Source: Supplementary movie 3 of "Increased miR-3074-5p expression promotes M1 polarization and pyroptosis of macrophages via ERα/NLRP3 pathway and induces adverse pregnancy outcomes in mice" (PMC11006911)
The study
The authors ask how a microRNA, miR-3074-5p, and its target, estrogen receptor alpha (ERα), act in macrophages, and whether substances released by such macrophages affect trophoblast cells, using mice and cultured cells.

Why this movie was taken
It belongs to a co-culture model of implantation. A spheroid of human extravillous trophoblast cells (HTR-8/SVneo, expressing EGFP, green) sits on decidualized human endometrial stromal cells (T-HESC, membranes labelled with PKH26, red). After 6 h of co-culture, conditioned medium from THP1-derived macrophages was added (50%), and live confocal imaging followed for 10 h; the legend gives 1 h intervals. The four movies appear to match four media: control fragment (NC), miR-3074-5p mimic, ERα siRNA and LPS. By that order this would be ERα siRNA, but neither caption nor frames confirm it. The view is a single tilted 3D rendering with a box outline; no clock or scale bar is visible in the frames supplied. The file has 15 frames, so the exact frame interval is uncertain.

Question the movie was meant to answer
How do the spheroid's shape and the area it covers on the stromal layer behave over time in this conditioned medium?

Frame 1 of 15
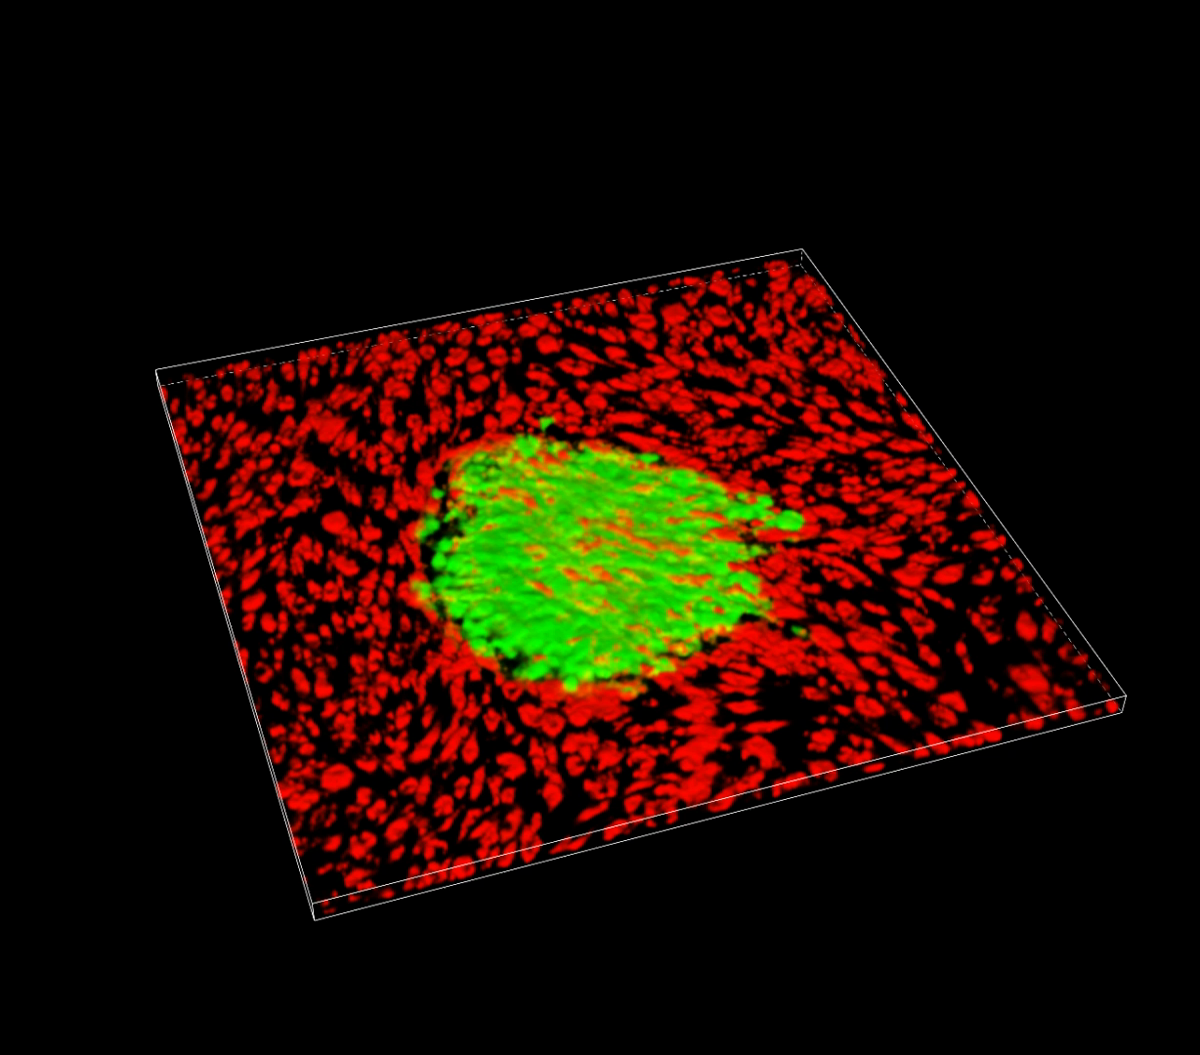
The system models the maternal-fetal contact at implantation: extravillous trophoblast cells, expressing EGFP, meet decidualized stromal cells whose membranes carry PKH26. In early pregnancy, trophoblasts leave their parent tissue and invade the decidua by gripping matrix, loosening cell-cell contacts and secreting proteases, while stromal cells move aside or migrate around them. Decidual macrophages tune this through what they release. Here only their conditioned medium is present, so any macrophage effect must come from soluble factors or vesicles rather than cell contact; in other work, vesicles from inflammatory THP-1 macrophages slowed HTR-8 trophoblasts [PMC8058722]. The question is whether the trophoblasts go on spreading, stall or retract.

After about 6 h of co-culture, the spheroid has already attached and flattened into a broad, cohesive sheet rather than a ball resting on the stroma. PKH26 streaks run between the trophoblasts, so stromal cells probably lie beneath or among them, although dye transfer or overlap in the 3D rendering could look the same. Most of the margin is compact, but a short chain of rounded trophoblasts juts out on one flank, rounded cells sit loosely with small gaps behind them on the opposite flank, and a few EGFP cells lie apart, perhaps early emigrants or poorly attached cells. Stromal cells pack closely against parts of the border; around the chain's flank many already point toward the spheroid, while along the opposite flank they tend to lie parallel to its edge. This is the baseline footprint; one frame cannot show whether it is growing.

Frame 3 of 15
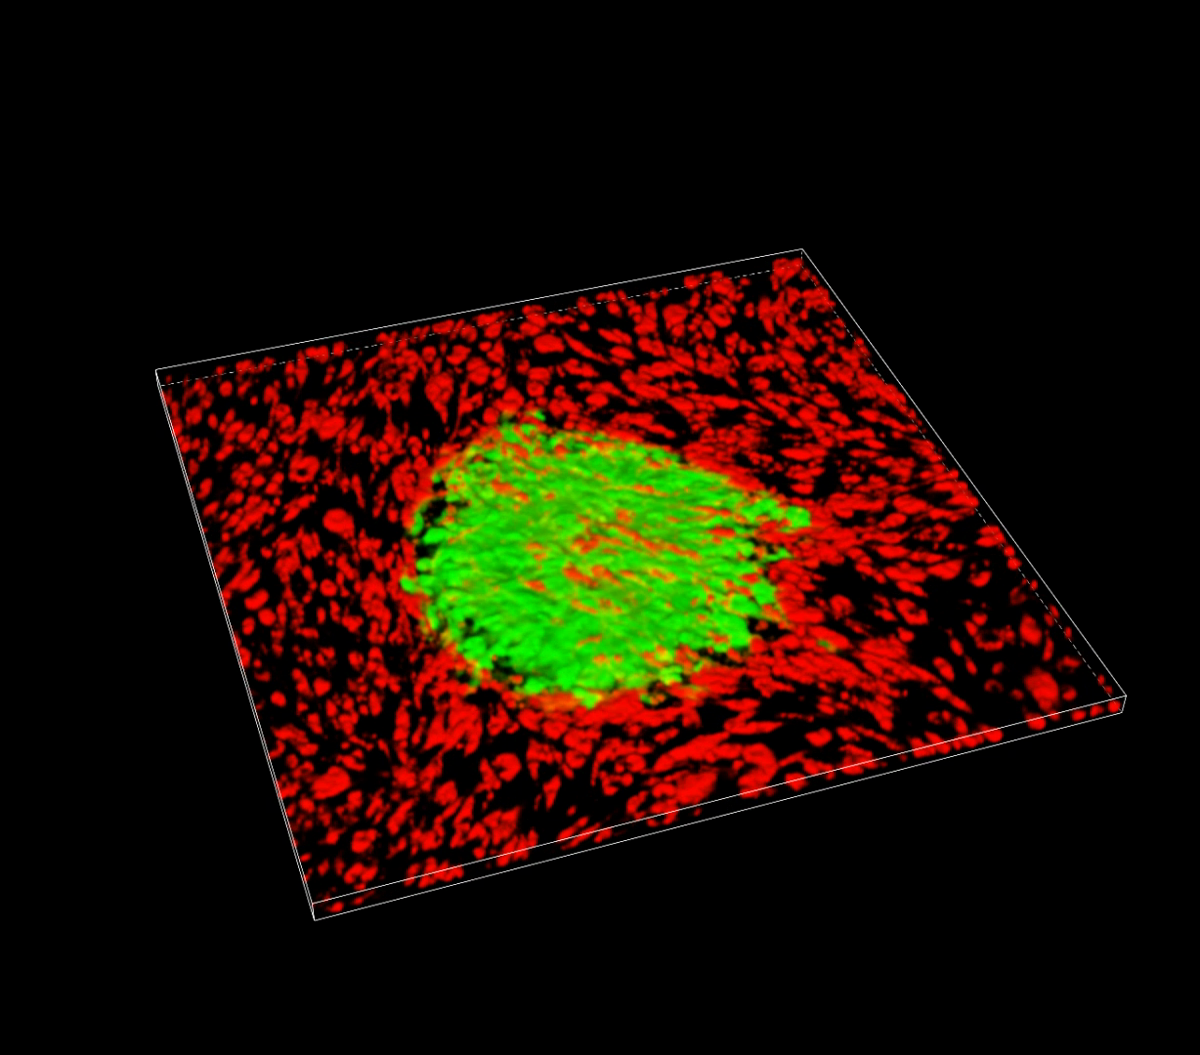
The trophoblast sheet is spreading as a unit: the area it covers has already grown by about a fifth, with its margin advancing on every side and the core staying in place and continuous. The far border, which the tilted view foreshortens, moves out furthest. Border cells look more separated, with small gaps between them, so they probably pull outward while still anchored to their neighbours. The sheet edge has caught up with the EGFP cell that lay just beyond the far border, so that cell has not escaped. The side chain has hardly lengthened, and its rounded tip cell has become less bulbous, perhaps gripping the substrate better.

The stroma is rearranging too. Beside the chain and along the neighbouring flank, stromal cells gather into elongated, aligned bundles, leaving cell-poor gaps. The dim EGFP cell within one bundle shifts outward with it, which suggests it is carried rather than crawling alone. Stromal migration and traction could therefore help open or pull the border. Such early spreading may be momentum from attachment, so it does not yet reveal an effect of the medium.

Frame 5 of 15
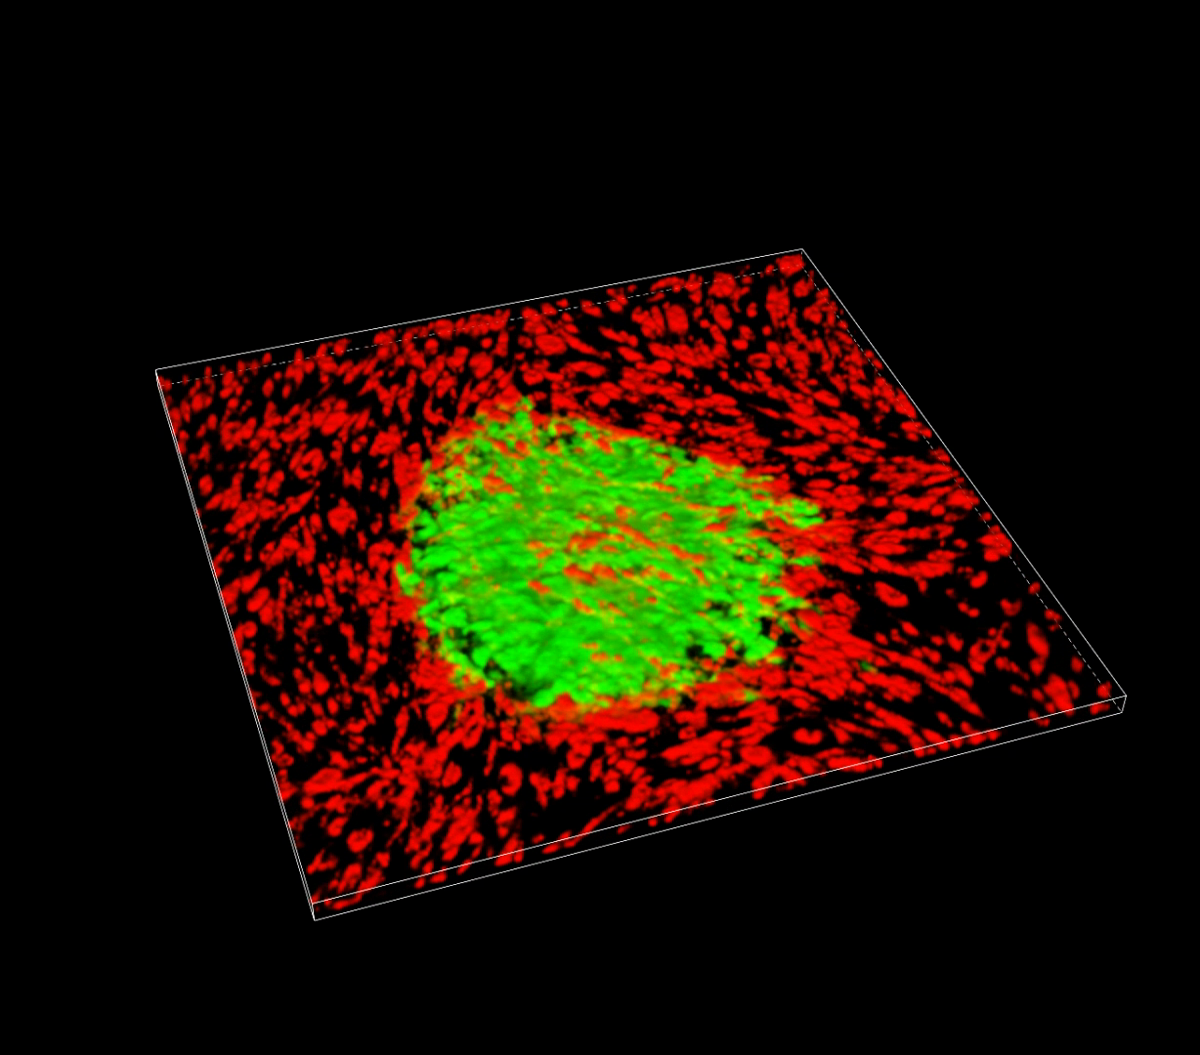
The trophoblast sheet is still spreading, with no sign of stalling or retraction, and with the tilt of the view allowed for, it advances at a similar pace on all sides; its footprint is now about a third larger than at the start. What sets apart the flank facing the stromal bundles is its texture: gaps have widened just inside that border while the cells outside them moved outward, so the rim is probably pulling on the core faster than cells behind can fill in. Loosened junctions would help, though local cell loss could also leave holes. On the opposite flank the early gaps behind rounded border cells have mostly closed. The side chain has gained little length; the neighbouring margin is catching up, making it less a lone spearhead than part of a ragged, advancing edge.

Stromal cells next to this edge are packed densely, and those farther out lie elongated in a fan pointing away from the sheet. The dim EGFP cell again moves outward with its bundle, strengthening the idea that it is carried. Stromal cells may therefore be leaving ahead of the trophoblasts, or being pushed. Dim EGFP mixed with PKH26 along the adjoining border suggests the two populations interleave there, although overlap in depth could mimic this.

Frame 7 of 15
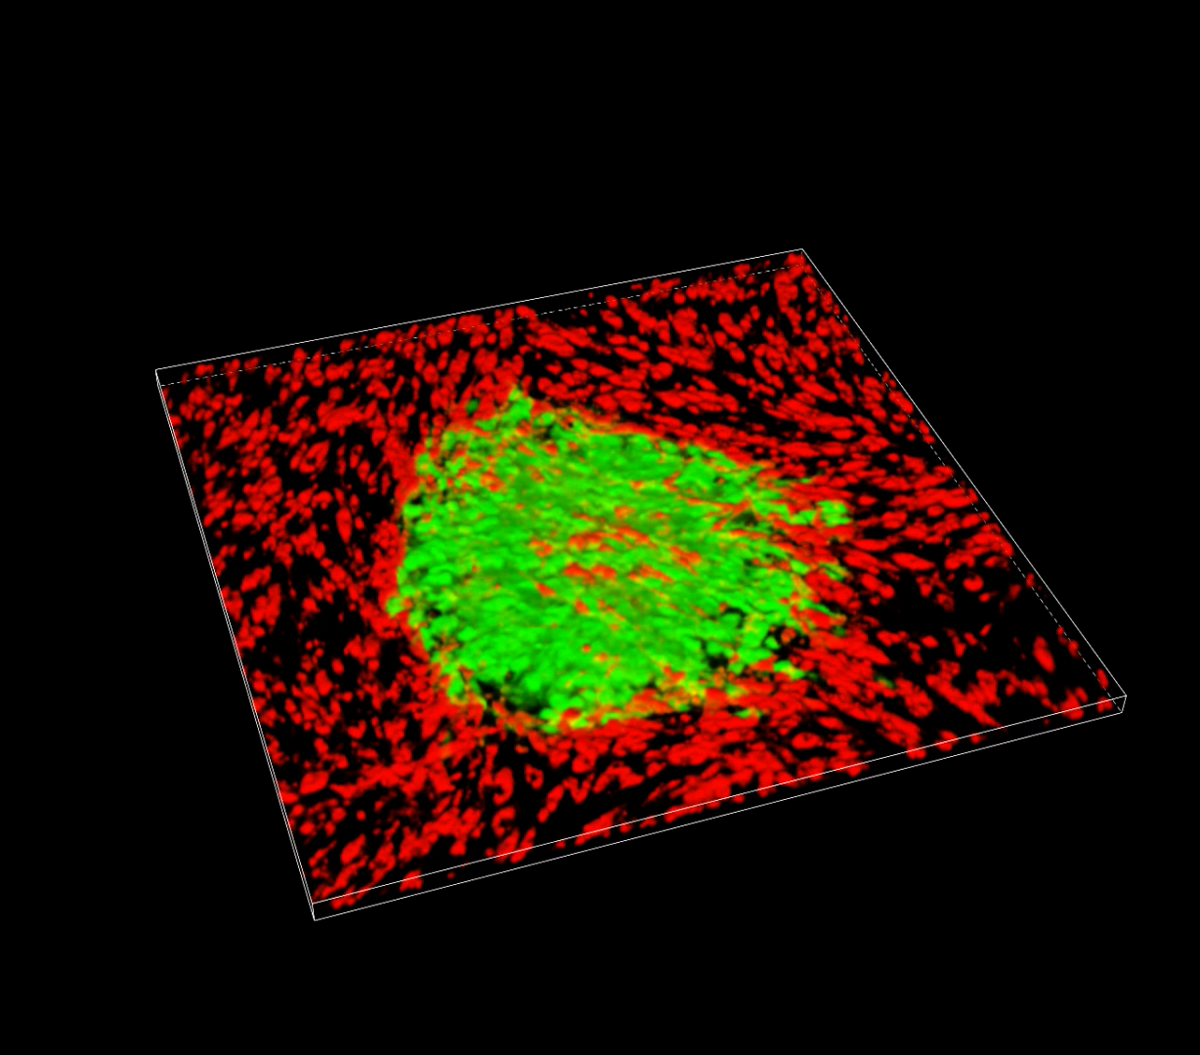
The trophoblast sheet keeps expanding, and its flank facing the stromal bundles, here called the leading flank, is now fraying as cells there advance faster than the sheet behind them. The side chain, which had barely lengthened before, now pushes farther out. Its tip cells briefly opened into a ring around a spot of PKH26 and then split into separate cells, while other PKH26-labelled cells and a small cell-poor gap appeared near its base. The tip is therefore probably pulling on a thinning link to the sheet, with stromal cells slipping in between. The gaps inside the neighbouring rim persist and spread, yet the cells outside them still move outward, which favours traction over simple cell loss.

The dense stromal bundle ahead of this rim is loosening into separate elongated cells that fan outward, and the dim EGFP cell drifts with them. Cells packed by the sheet may be dispersing as it advances. Fraying is not the only mode of advance: the far border, foreshortened by the tilt, is drawn out into a blunt EGFP corner and gains as much ground as any part of the sheet. On the opposite flank, stromal cells form a tight band along a smoother border that still advances, so local stromal packing may affect how the edge moves, as a front or as single cells, more than whether it moves.

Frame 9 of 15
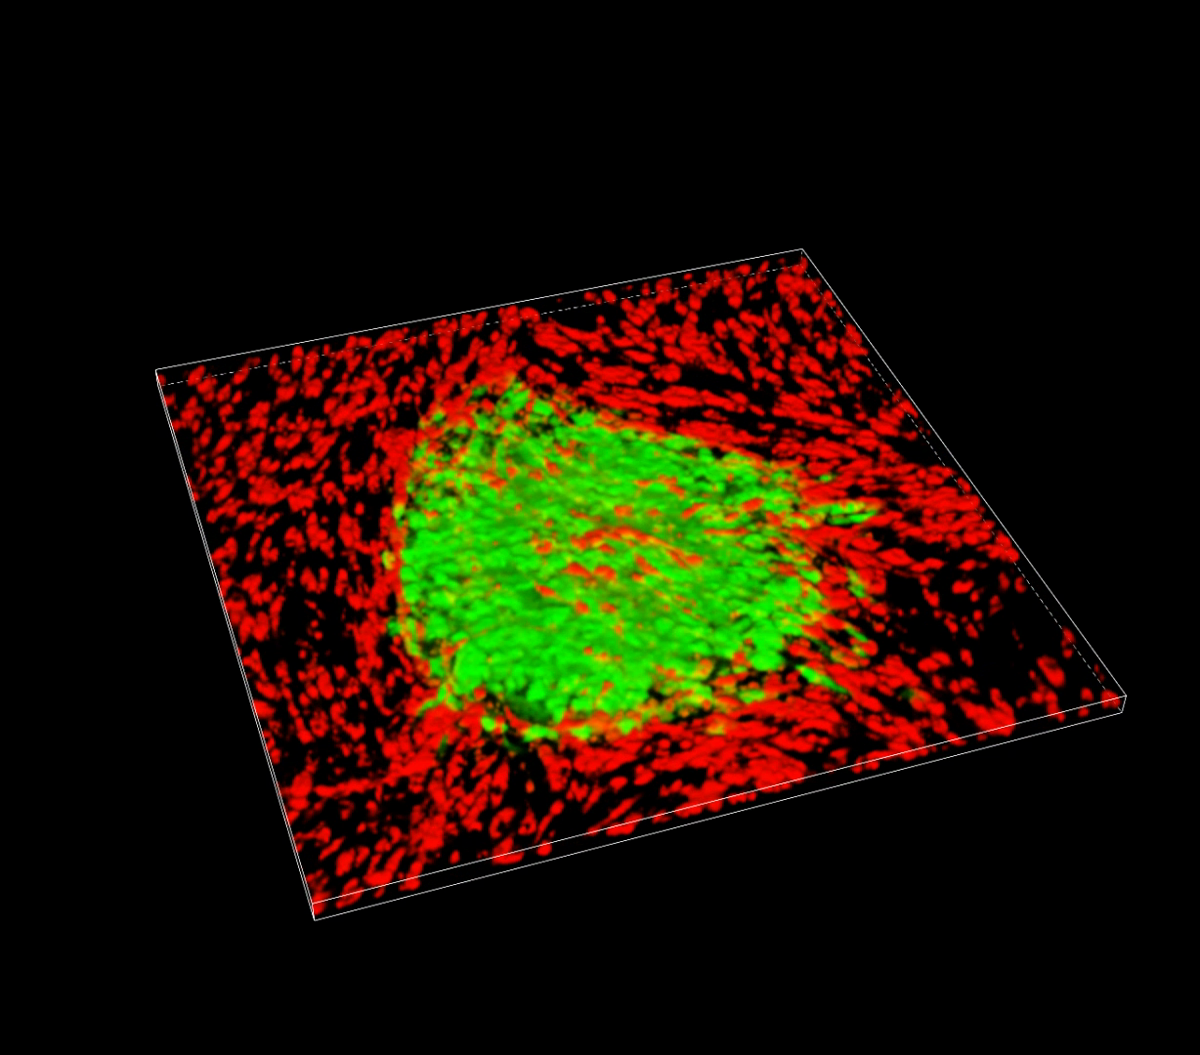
The trophoblasts on the leading flank are shifting from a cohesive margin to invasion as strands and small groups, while the sheet behind them follows. The side chain's rounded tip cells have become slender and point outward, with stromal cells now largely filling the link to the sheet. Neighbouring trophoblasts also stretch out between PKH26-labelled cells, so the chain is one of several projections. This suggests stronger polarity and looser junctions, but tracks between aligned stromal cells could also guide and elongate them.

The gaps behind this rim have largely closed as EGFP cells fill them, which supports earlier traction with delayed filling and argues against lasting cell loss. Ahead, the stromal fan thins beside a cell-poor zone that stays open; stromal cells here are still moving away, and the dim EGFP cell drifts with them. The opposite border has all but stopped behind its stromal band, apart from an EGFP cell or two now on the band's outer side, while the near and far borders go on advancing, so expansion has become uneven. A bath-applied medium might promote motility, but it is unlikely by itself to set such differences; local stromal organisation probably contributes.

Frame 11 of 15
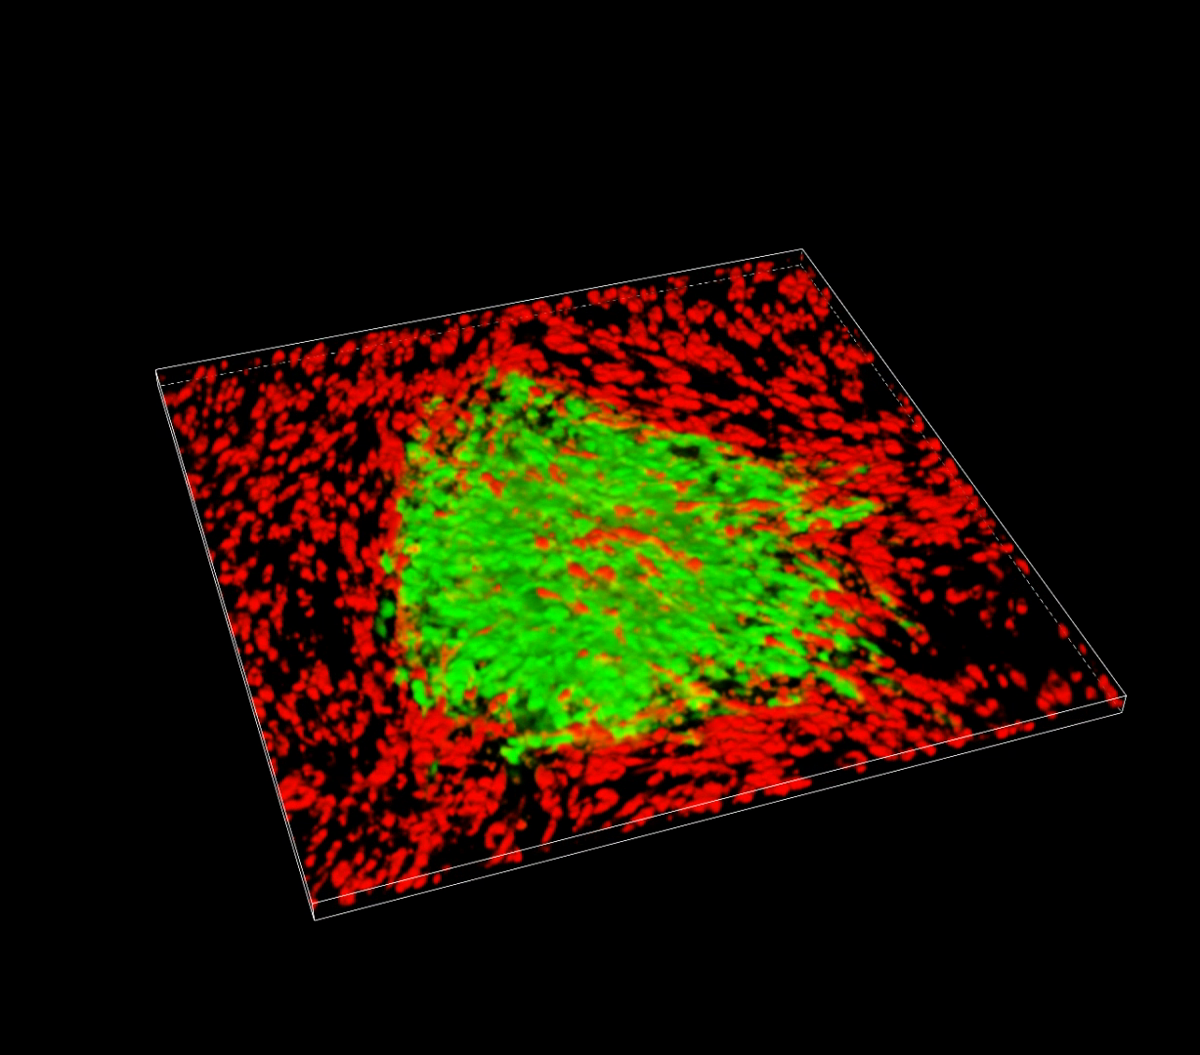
The sheet is becoming angular: almost all of its advance now comes from its far corner and the near edge, above all where that edge meets the leading flank, while the borders between them hardly move. On the leading flank the projections are consolidating. The side chain's tip has stalled, but EGFP cells fill much of the stroma-occupied link behind it, so the chain looks less like a detaching group than a foothold the sheet is catching up with. Nearby, slender trophoblasts mixed with stromal cells push on to the edge of the cell-poor zone, and EGFP cells behind them lie more nearly in line with this direction. Traction passed from front to rear could align them, as could the stromal tracks they follow.

New gaps open along the far border and remain along the near one, so spreading still seems to outpace filling in places. A strand reaches outward from the near corner, and on the opposite flank several EGFP cells now sit outside the stromal band, which otherwise still holds. Packed stroma probably slows trophoblasts rather than blocking them. The dim EGFP cell keeps drifting outward with its stromal neighbours.

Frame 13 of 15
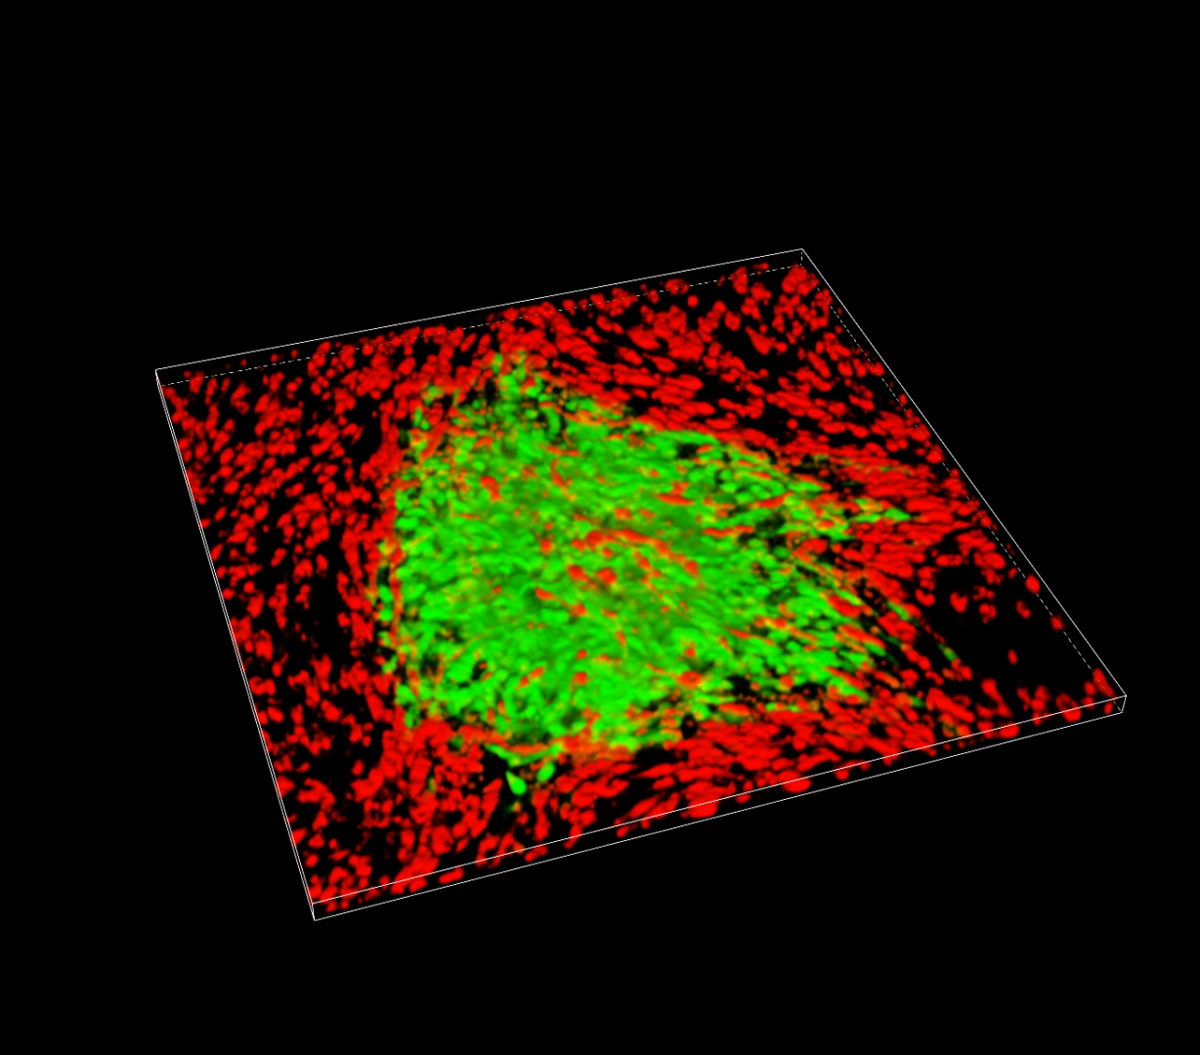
The trophoblast sheet is still expanding, and by now covers about twice its starting area; more of its advance comes from small groups and single cells whose links to the core are thinning. The side chain, which I described as stalled and being consolidated, has pushed outward again. Its base has thinned and opened into gaps, with PKH26-labelled cells between its segments, so it again looks more like a group pulling loose.

On the same flank, a slender EGFP cell moves steadily along the cell-poor zone beside a stromal cell, outpacing the EGFP cell behind it, and the zone itself shrinks as cells move in. It probably crawls along a shared track, though its stromal partner could be towing it. The dim EGFP cell, which had drifted with its bundle until now, has nearly stopped among crowded stromal cells near the edge of the field. At the near corner, the strand has swung outward into two bright cells, one teardrop-shaped, with open space behind them; weakened adhesion under traction would explain this. The far corner also extends as a loose cluster. On the opposite flank the stromal band stays in place, but EGFP cells outside it now form a short row, so trophoblasts pass it without displacing it. The medium therefore does not halt spreading here, but this movie alone cannot show whether it promotes it.

